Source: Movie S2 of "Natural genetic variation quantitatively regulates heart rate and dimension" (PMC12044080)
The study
The authors compare inbred strains of medaka (Japanese rice fish), use crosses between them to look for genes linked to embryonic heart rate, and then edit candidate genes in embryos to test what they do in the heart.

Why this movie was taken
It documents living embryos from the gene-editing test. One-cell embryos, from an HdrR-strain line with a fluorescent heart reporter (myl7::eGFP; myl7::H2A-mCherry), were injected with Cas9 mRNA and a guide RNA; these first-generation edited embryos are called crispants and can be mosaic. Controls were mock-injected. Embryos were raised at 28 °C and filmed 4 days after fertilization. The view appears to be plain bright-field colour, so no colour reports a marker. Seven labelled panels, one embryo each: top row control, btbd1, phka2, ptprd; bottom row an empty black panel, then rrad, blzf1, adprhl1. Each movie lasts 10 s, played in real time. No clock or scale bar is shown, and the temperature during filming is not stated.

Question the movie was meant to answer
How do the heart's form, position and beating in each edited embryo compare with the control?

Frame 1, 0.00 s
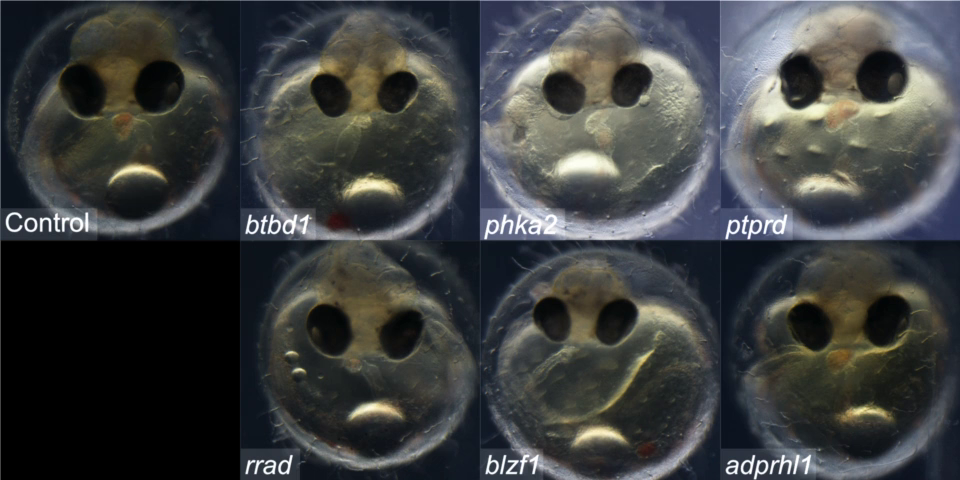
Each panel shows a medaka embryo inside its chorion, its heart lying just behind the pigmented eyes against the large yolk with its oil droplet. At this age the heart should have looped from a straight tube, the atrium moving to lie beside the ventricle (PMC8682894). Blood returning over the yolk enters the atrium, passes to the ventricle and leaves through the outflow tract toward the gills and body, driven by a pacemaker at the venous end. Cas9 cutting of each candidate gene tests whether cardiomyocytes need it to shape the heart or set its rhythm, although mosaic editing means one embryo cannot define a gene's effect.

The control heart is compact, sits at the midline between the eyes and is tinted by haemoglobin, so it holds blood. The ptprd and adprhl1 hearts are similarly placed and blood-filled. In the phka2 embryo the heart is instead drawn out over the yolk, a pale upper segment bent against a blood-tinted lower one, suggesting incomplete looping or stretching. The btbd1 heart is pale and long, and rrad's has a small tinted knob above a pale strand. In blzf1 a granular strand running obliquely from below one eye over the yolk is probably an unlooped, string-like heart. Dense blood patches low on the btbd1 and blzf1 yolks probably mark pooling. Beating, and how much of the tint is beat phase, cannot be judged from one frame.

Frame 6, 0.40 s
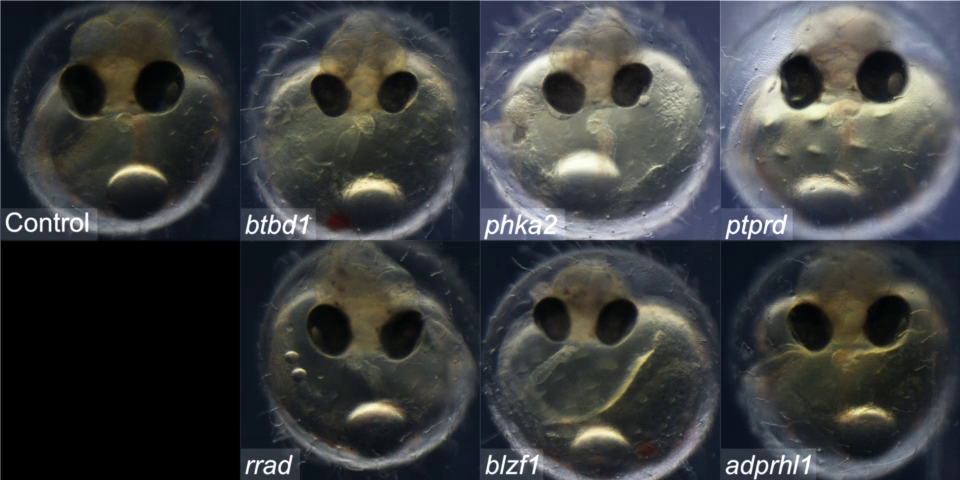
The hearts are beating, and already the phka2 chambers do not move together. Its lower segment, the atrium on the venous side, holds blood at first and has squeezed pale by about 0.24 s, yet the bent upper segment, probably the ventricle, neither fills nor tints. The atrium then collects blood again by 0.40 s. That is an atrial beat without a ventricular filling, so conduction between the chambers may be failing, though one instance cannot show a pattern.

The control's blood-tinted chamber shrinks after about 0.2 s to a pale rounded profile, while tint gathers behind it, toward the yolk: one chamber empties as the venous side refills. The ptprd heart shows the same exchange; adprhl1's tinted chamber empties more gradually.

The btbd1 heart contracts in sequence. Its long lower segment narrows by 0.16-0.24 s as the upper one rounds out, consistent with a wave travelling from the venous end, but its contents stay almost colourless and the yolk blood patch stays put. Rrad's small knob loses tint while its strand swells. In blzf1 the granular strand lies narrow and still, then swells at 0.40 s, the first sign that it is a beating heart tube. Tint at one instant therefore partly reflects beat phase.

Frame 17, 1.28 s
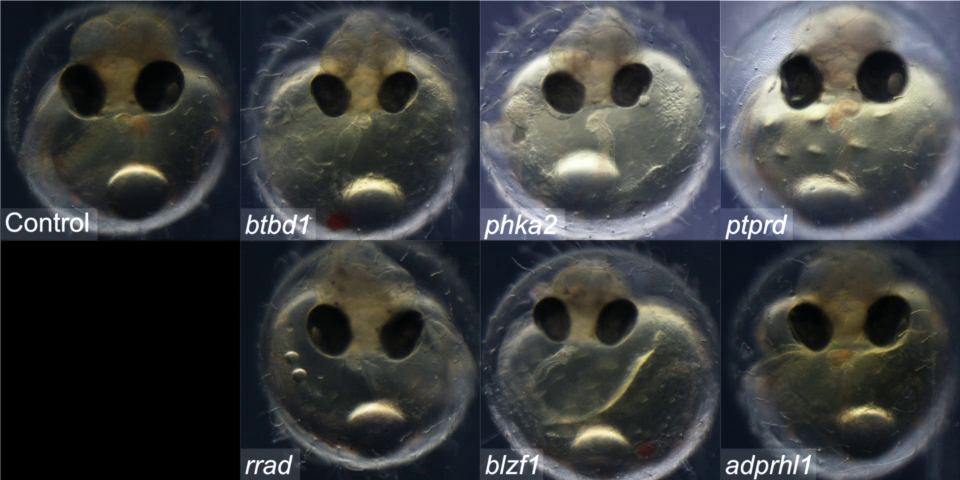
The hearts now complete whole cycles, and two of them drop ventricular beats. In phka2, blood collected in the atrium passes into the bent ventricle at 0.72-0.88 s, and the ventricle then squeezes it out. The atrium refills by 1.04-1.12 s and contracts again near 1.20 s, but the still-contracted ventricle takes no blood. Atrial beats that alternately fill and fail to fill the ventricle suggest 2:1 atrioventricular (AV) block, in which every second atrial beat is not followed by a ventricular one.

Adprhl1 also loses coordination. Its ventricle has emptied by about 0.48 s, when the atrium below it is tinted. The atrium squeezes by 0.64 s, yet the ventricle stays collapsed until the next atrial beat fills it at 1.12-1.20 s.

The control fills its chamber with blood by about 0.72 s, empties it by about 1.1 s, and gathers tint beside it by 1.20 s, one filling per beat. Ptprd alternates in the same order but faster, near 0.55 s. Rrad's knob tints near 0.5 and 1.1 s as its strand empties. Btbd1 squeezes again near 0.88 s around almost colourless fluid, its blood patch still pooled.

The blzf1 strand does beat: it swells near 0.40 and 1.04 s, then narrows from the venous end, with faint tint at its head end after each swelling.

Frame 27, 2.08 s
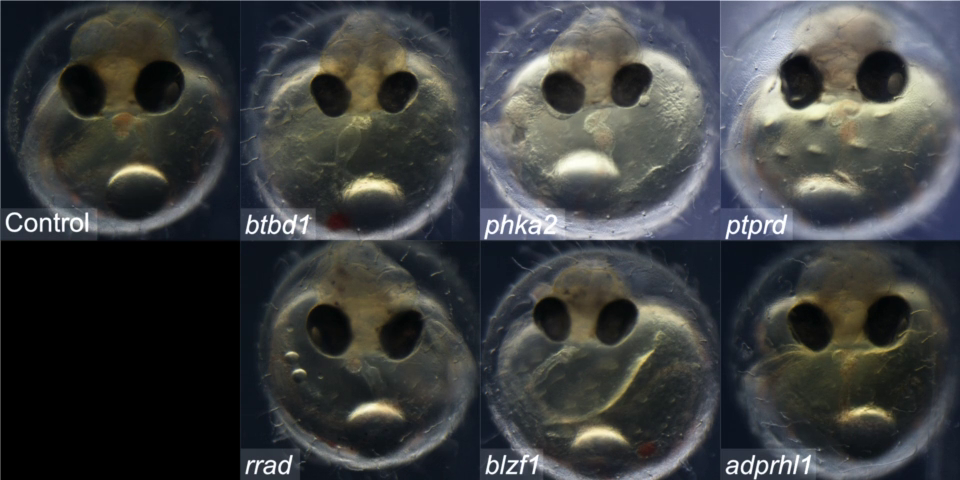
The chambers of the phka2 heart keep a 2:1 pattern. Blood gathers in its atrium at 1.36-1.60 s and crosses into the ventricle at 1.68-1.84 s, about 1 s after the previous filling, with one unproductive atrial squeeze near 1.20 s in between. The atrium is tinted again by 2.08 s. Its own interval is thus near 0.5 s, so the slow ventricle does not come from a slow pacemaker. In medaka, crispants of the sodium-channel gene scn4ab also show regular 2:1 or more severe AV block (PMC8682894).

In adprhl1 the full ventricle ejects at 1.60-1.68 s while the atrium fills. The atrium squeezes near 1.76-1.84 s, but the ventricle remains collapsed and a blood-tinted streak lengthens toward the yolk. With no room ahead, some blood was probably pushed back.

The control chamber fills near 1.44 s and 2.08 s, giving a cycle of roughly 0.68 s with every atrial beat followed by a ventricular filling. Ptprd refills near 1.2 and 1.7 s, so its rhythm is faster, about 0.53 s. Rrad's knob tints near 1.52 and 2.08 s, also about 0.53 s, with one filling per beat. Btbd1's lower segment squeezes near 1.5 s and widens again around almost colourless fluid. Blzf1's strand swells again near 1.7 s, keeping a beat close to the control's.

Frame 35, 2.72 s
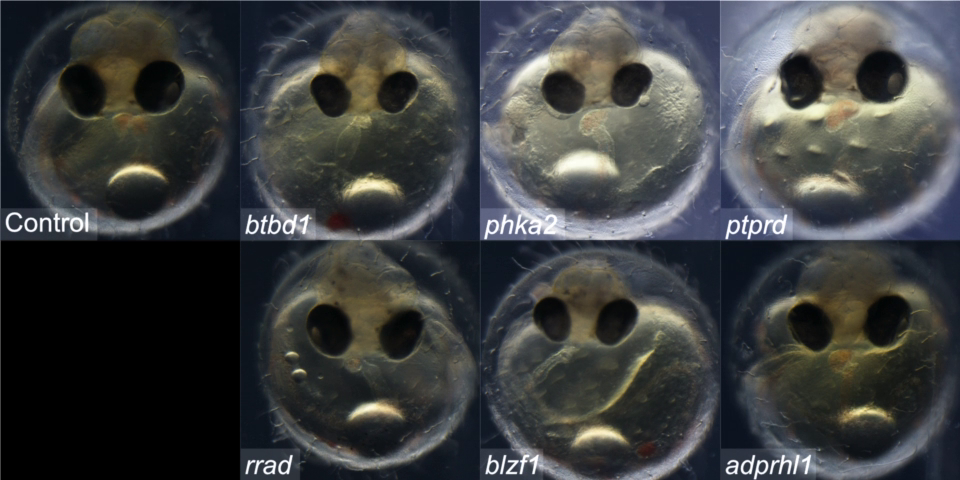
The phka2 heart again needs two atrial beats for one ventricular beat. Its atrium is full near 2.16 s and squeezes by 2.24 s while the bent ventricle stays pale and contracted. The atrium refills, and its next squeeze near 2.64-2.72 s sends blood into the ventricle. The alternation is regular, which fits a stable 2:1 block better than occasional dropped beats. The cause could be slow conduction through the AV canal or a ventricle that recovers too slowly to answer every beat; the movie does not separate these.

The adprhl1 ventricle, collapsed at the start, receives blood from the atrium at 2.32-2.40 s and then stays full through 2.72 s instead of ejecting promptly. The ventricle is therefore paced separately from, and more slowly than, the atrium.

The control chamber empties by about 2.4 s and refills by 2.72 s, supporting its roughly 0.68 s cycle. Ptprd empties and refills faster. The rrad knob tints again near 2.6 s, still faster than the control. In human cardiomyocytes, loss of Rad raises L-type calcium current (PMC7642210), one possible route to a fast beat, but one possibly mosaic embryo cannot establish that. Btbd1 squeezes near 2.2 s around almost colourless fluid. Blzf1's strand swells near 2.3-2.4 s and narrows again.

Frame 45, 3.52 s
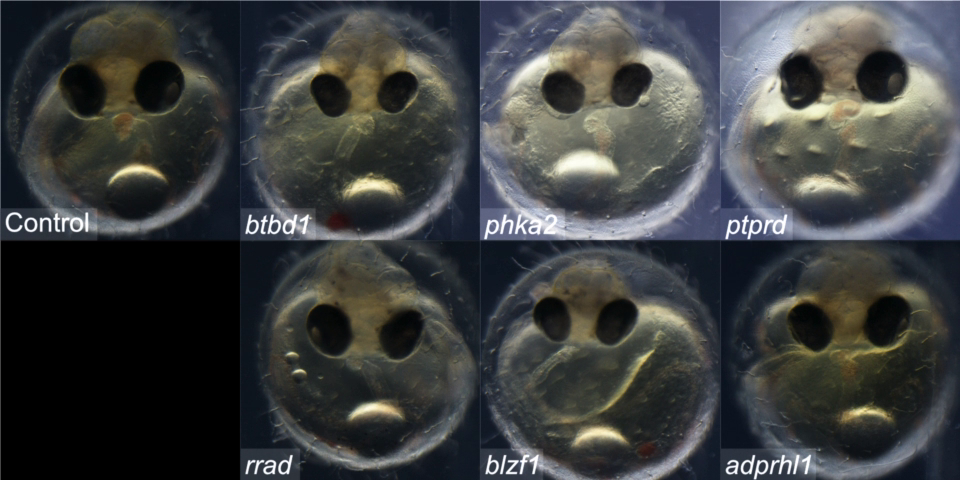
In phka2 the ventricle contracts normally once it is filled, but half of the atrial beats find it shut. It is full at 2.72-2.88 s and empties by about 3.0 s as the atrium takes up blood. The atrium squeezes near 3.12-3.20 s against the contracted ventricle, which gains no tint, and then refills by 3.52 s ready for the next attempt. The long wait between ventricular beats thus contains a complete extra atrial beat, so its pacemaker is running at about 0.5 s.

In adprhl1 the mismatch is longer. The ventricle stays full from 2.72 s, an atrial squeeze near 2.96 s pushes in little more blood, and only at about 3.2-3.4 s does the ventricle eject. Meanwhile the atrium fills again by 3.44-3.52 s.

The control completes another beat on schedule: its chamber is full by about 2.80 s, pale near 3.12 s as blood collects beside it, and full again by 3.44 s. Ptprd keeps moving blood at its faster pace. The rrad knob tints near 3.2 s and fades, one small filling per beat. Btbd1's lower segment squeezes near 2.88 and again at 3.52 s, about 0.67 s apart, as the upper one rounds out; its pooled blood is unmoved. Blzf1's strand swells and narrows near 3.0-3.1 s.

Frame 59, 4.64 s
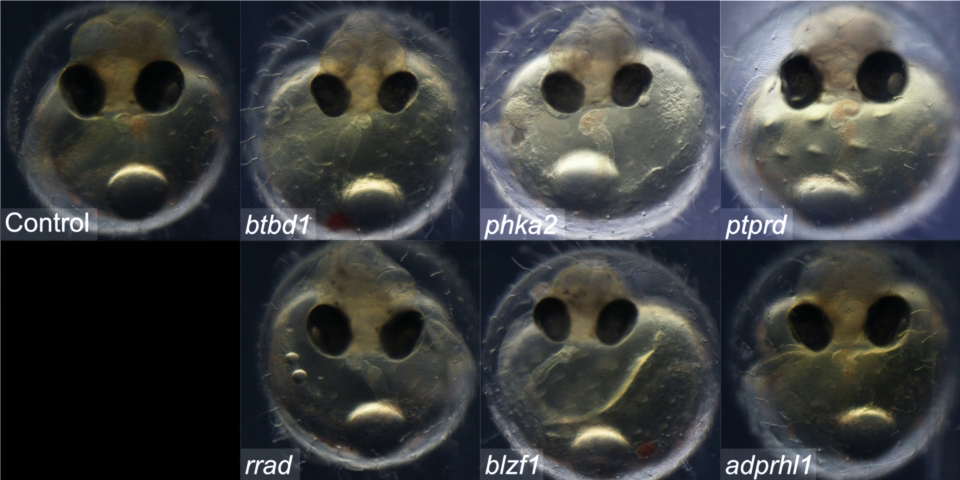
The phka2 heart keeps its 2:1 rhythm. The atrium fills the ventricle at 3.60-3.68 s, squeezes again near 4.16 s while the ventricle is contracted and pale, and fills it at 4.64 s, so ventricular beats are still about 0.96 s apart with an unanswered atrial beat halfway. This argues against slow pacemaker firing. PHKA2 encodes the liver-type regulatory subunit of phosphorylase kinase, which activates glycogen breakdown (PMC6441210). How its loss could impair conduction is unknown; poor fuel supply, the stretched AV canal or an effect of the injection are only guesses.

The adprhl1 atrium squeezes near 3.60 s against a contracted ventricle, and a blood-tinted streak then extends toward the yolk at 3.68-3.76 s, probably partly backflow. The next atrial beat fills the ventricle at 4.16 s, and it ejects by about 4.5 s.

The control is full by about 4.08-4.24 s and has cleared by 4.48 s, keeping its roughly 0.68 s cycle. Rrad's knob tints at about 3.68 and 4.24 s, still faster. Btbd1's lower tube narrows at 3.52 and 4.24 s and widens in between and again by 4.64 s, a beat close to the control's, so lack of red-cell transport is its clearer defect. Blzf1's strand swells near 3.6 and 4.3 s, also close to the control's pace.

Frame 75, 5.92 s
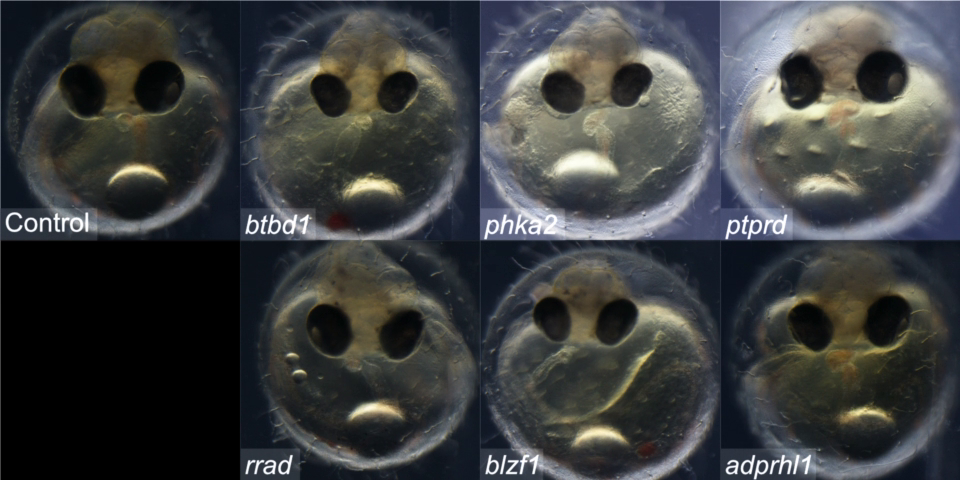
The control heart keeps an even beat. Its chamber is full of blood at about 4.8 and 5.5 s, and by 5.92 s it has cleared while blood waits on the venous side. Counted from its first refilling, seven beats average about 0.68 s.

The phka2 ventricle empties by about 4.9 s, misses the atrial squeeze near 5.12 s, and fills with the next one at 5.60-5.68 s, paling again by 5.92 s. Atrial beats near 0.5 s and ventricular beats near 1 s confirm a steady 2:1 ratio.

The adprhl1 atrium squeezes near 4.80 s with the ventricle collapsed, leaving a blood streak toward the yolk at 4.88-4.96 s. The next beat fills the ventricle at 5.32-5.36 s, which then stays full to the end of this interval while the atrium fills again behind it. Its ventricular intervals have varied between about 1.2 and 1.8 s, so two or three atrial beats pass for each ventricular one.

Btbd1's colourless lower tube squeezes near 4.85 and 5.52 s and is widening by 5.92 s, holding about 0.67 s, essentially the control's pace. A faint tint crosses its lower segment near 5.4-5.5 s, so a few red cells may pass, but its pooled blood stays put. Rrad and ptprd keep beating at about 0.53 s. Blzf1's strand swells near 5.0 and 5.6 s.

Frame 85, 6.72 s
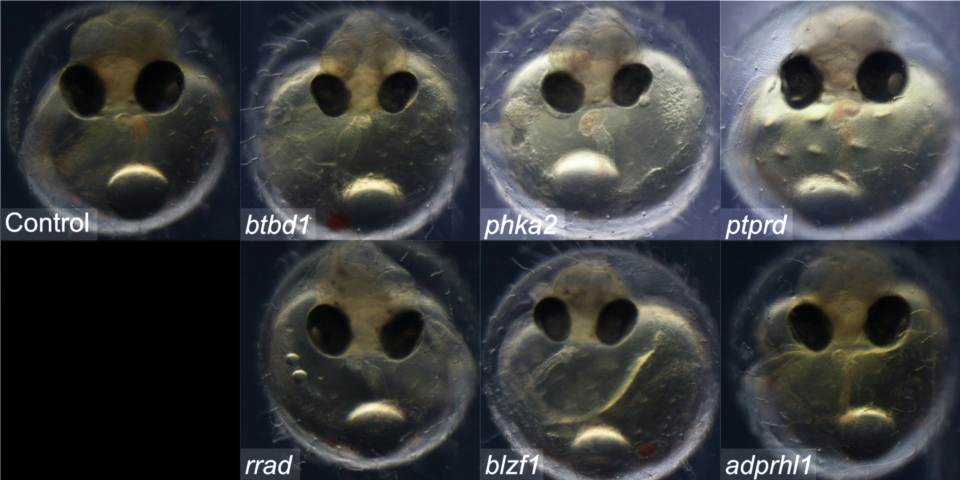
The phka2 heart completes another two-for-one cycle. Blood fills the atrium near 6.00-6.08 s, and the atrium squeezes by about 6.16-6.24 s without tinting the ventricle. It refills by 6.40 s, and its next squeeze fills the ventricle at 6.56-6.72 s. Six ventricular intervals average about 0.98 s, roughly 61 beats per minute, while the atrium beats at about twice that, near 120. The control is full near 6.16 s and cleared by 6.48 s, holding about 0.68 s, or 88 per minute. The phka2 pacemaker is therefore faster than the control's, and its slow pulse comes from AV block.

The adprhl1 ventricle is still full at the start, takes an atrial squeeze near 6.0 s and ejects only at about 6.3-6.5 s as the atrium fills. The atrium then squeezes at 6.56-6.64 s onto the collapsed ventricle, and a midline streak of blood appears toward the yolk, probably backflow mixed with venous inflow.

Ptprd keeps moving blood in order. The rrad knob tints briefly near 6.32 s and pales, one modest filling per beat. Btbd1's colourless tube squeezes near 6.2 s and widens again by 6.72 s, while its pooled blood stays put. Blzf1's strand swells near 6.3 s and narrows, again close to the control's rhythm.

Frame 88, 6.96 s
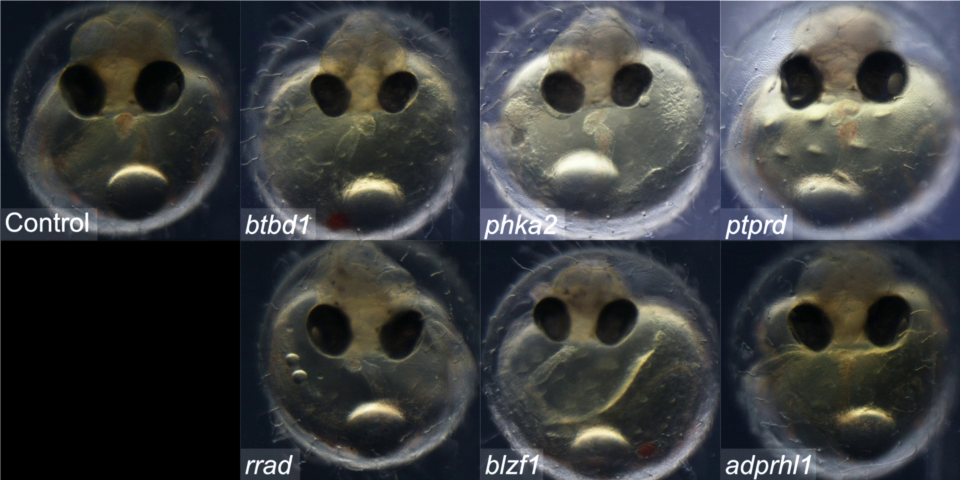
The btbd1 heart shows its beat sequence clearly here. The lower segment, probably the atrium, is wide at 6.80 s while the upper one is crumpled. By 6.88 s the lower has squeezed to a narrow tube and the upper has rounded out, so contraction in one chamber fills the next. Since fluid passes forward, the near absence of red cells more likely reflects blood held in the unmoved yolk pool than loss of chamber-to-chamber coupling. Earlier squeezes near 4.85, 5.52 and 6.2 s put the cycle at about 0.67 s, about 90 beats per minute, matching the control.

The phka2 ventricle loses most of its tint soon after 6.72 s while the atrium gains blood by 6.96 s. Its squeeze is quick; the rest of its long cycle is taken up by waiting while an atrial beat goes unanswered.

The adprhl1 ventricle stays collapsed while the midline streak shortens and blood collects in the atrium by 6.96 s.

The control chamber refills by 6.80-6.88 s, on schedule. Ptprd's upper chamber pales as blood gathers behind it. Rrad's knob tints weakly near 6.88 s. Blzf1's strand begins to swell at 6.88-6.96 s, about 0.65 s after its previous swelling.

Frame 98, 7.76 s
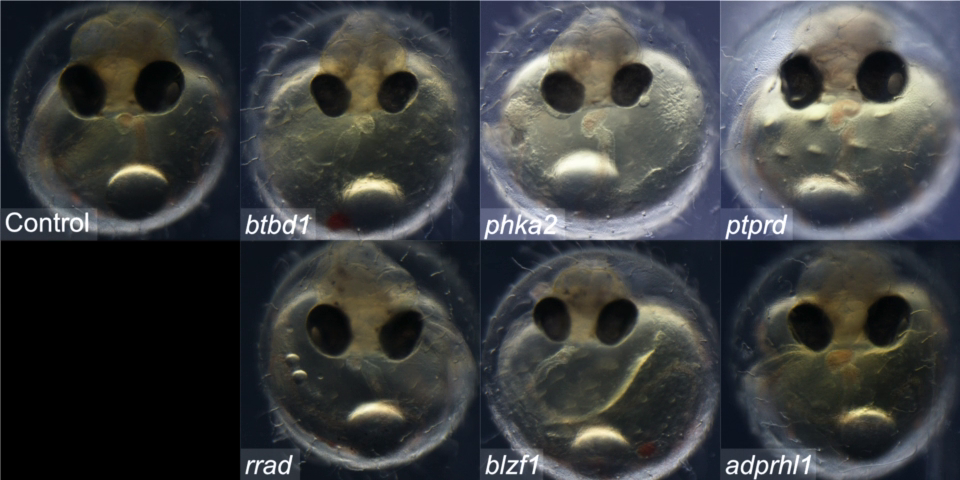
The phka2 heart again shows both an unanswered and an answered atrial beat. The atrium is tinted at 6.96-7.04 s and squeezes by 7.12-7.20 s while the contracted ventricle stays pale. It refills by 7.36-7.52 s, and its next squeeze fills the ventricle at 7.60-7.76 s, leaving the atrium narrow and pale. The 2:1 ratio has now held for seven ventricular intervals. A stable ratio suggests that the ventricle or AV canal has not recovered when every second impulse arrives. In human fetuses, long QT syndrome can cause such functional 2:1 block (PMC12711272), but nothing here measures ventricular recovery.

The adprhl1 atrium fills the ventricle at 7.12-7.20 s. The ventricle then stays full to 7.76 s while the atrium fills again behind it, so its contraction lags well behind the filling.

The btbd1 lower tube is wide near 7.36-7.44 s and has squeezed by 7.52-7.60 s with the upper segment rounded, keeping its 0.67 s cycle, still with almost no red cells.

The control fills near 7.44-7.52 s and has emptied by 7.76 s. Ptprd ejects, gathers blood on the venous side and refills. Rrad's knob tints near 7.4 s and ends pale. Blzf1's strand swells near 7.0 and 7.6-7.7 s, narrowing from the venous end after each swelling.

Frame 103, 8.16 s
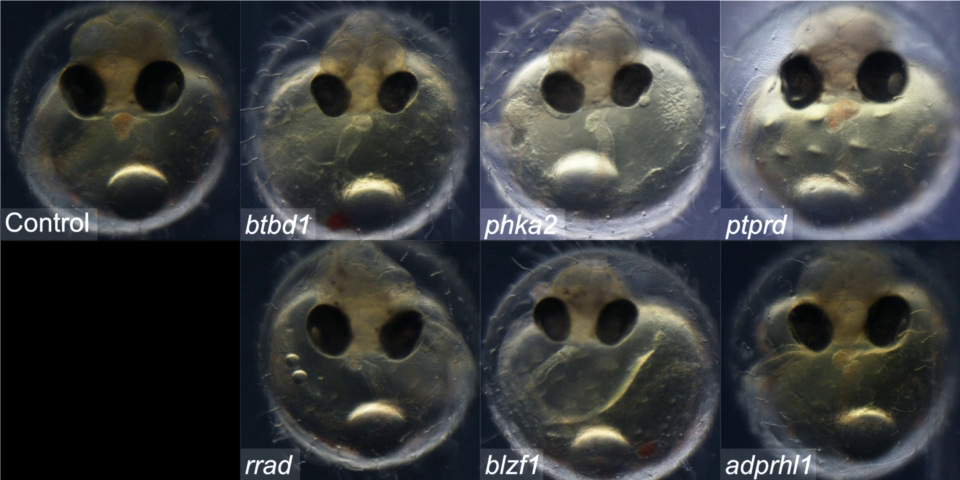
The control heart shows its filling sequence clearly enough to suggest chamber identity. Blood first lies as a streak on the venous side beside the pale, emptied chamber. It gathers into a compact pocket by 8.00 s, then crosses into that chamber, which is full at 8.16 s. The pocket is therefore probably the atrium and the receiving chamber the ventricle. Transfer takes only about 0.16 s, while venous collection takes longer. Eleven cycles average about 0.68 s, or 88 beats per minute. Ptprd shows the same order, with its upper chamber broadly blood-filled at the end.

In phka2 the same sequence breaks at the second step. The ventricle empties by about 7.9 s, the atrium gathers blood by 8.00 s and squeezes pale by 8.08-8.16 s, but the ventricle remains contracted and pale, so this atrial beat goes unanswered.

The adprhl1 ventricle is full at first, is met by an atrial squeeze near 7.84 s, and ejects only at about 8.0-8.2 s while the atrium refills. Btbd1's lower tube refills gradually to its widest at about 8.08 s and begins its quick squeeze by 8.16 s, around almost colourless fluid, while its yolk blood stays pooled. Rrad's knob tints at 7.92-8.08 s and then pales. Blzf1's strand finishes a squeeze near 7.76 s and then rests narrow.

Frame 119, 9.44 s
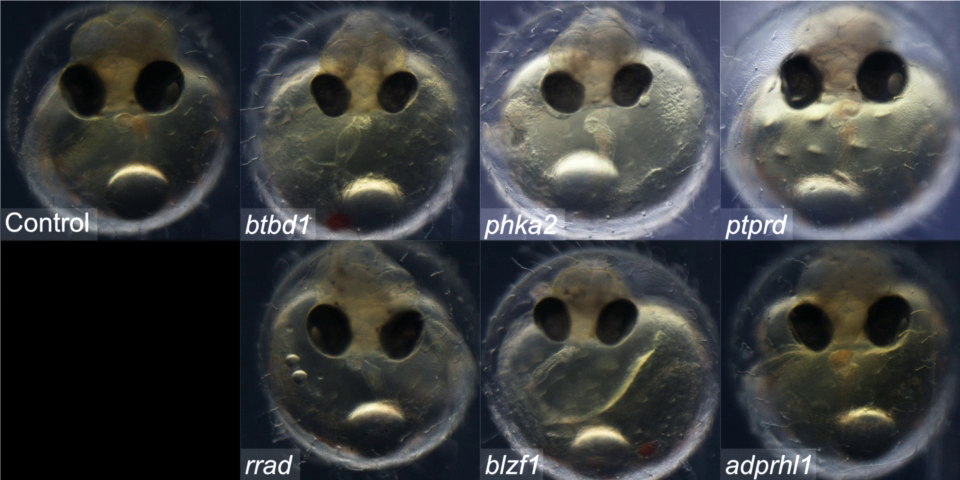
The phka2 heart still answers only every second atrial beat. Blood gathers in the atrium near 8.40 s, fills the ventricle at 8.56-8.72 s and has left it by about 8.9 s. The refilled atrium squeezes near 9.12 s without ventricular filling and holds blood again by 9.36-9.44 s. Ventricular fillings remain about 1 s apart and atrial squeezes about 0.5 s.

The adprhl1 ventricle pales by 8.24-8.32 s as the atrium fills. The atrium squeezes near 8.48 s, but the ventricle stays collapsed and blood streaks toward the yolk at 8.56 s. The next atrial beat fills the ventricle near 9.0 s, and it is still full at 9.44 s with blood waiting behind it.

The control fills near 8.16 and 8.80-8.88 s, and by 9.44 s its ventricle is a pale rounded pouch with blood gathered in the atrium beside it, a cycle near 0.68 s.

Btbd1's lower segment squeezes near 8.2 and 8.85 s and is wide at 9.44 s with the upper one crumpled, the same state as at 6.80 s four cycles earlier, so each lasts about 0.67 s. The fluid is almost colourless and the yolk blood unmoved. Ptprd has ejected, leaving blood on the venous side. Rrad's knob tints near 8.48 and 8.96 s. Blzf1's strand swells near 8.3 and 9.0 s.

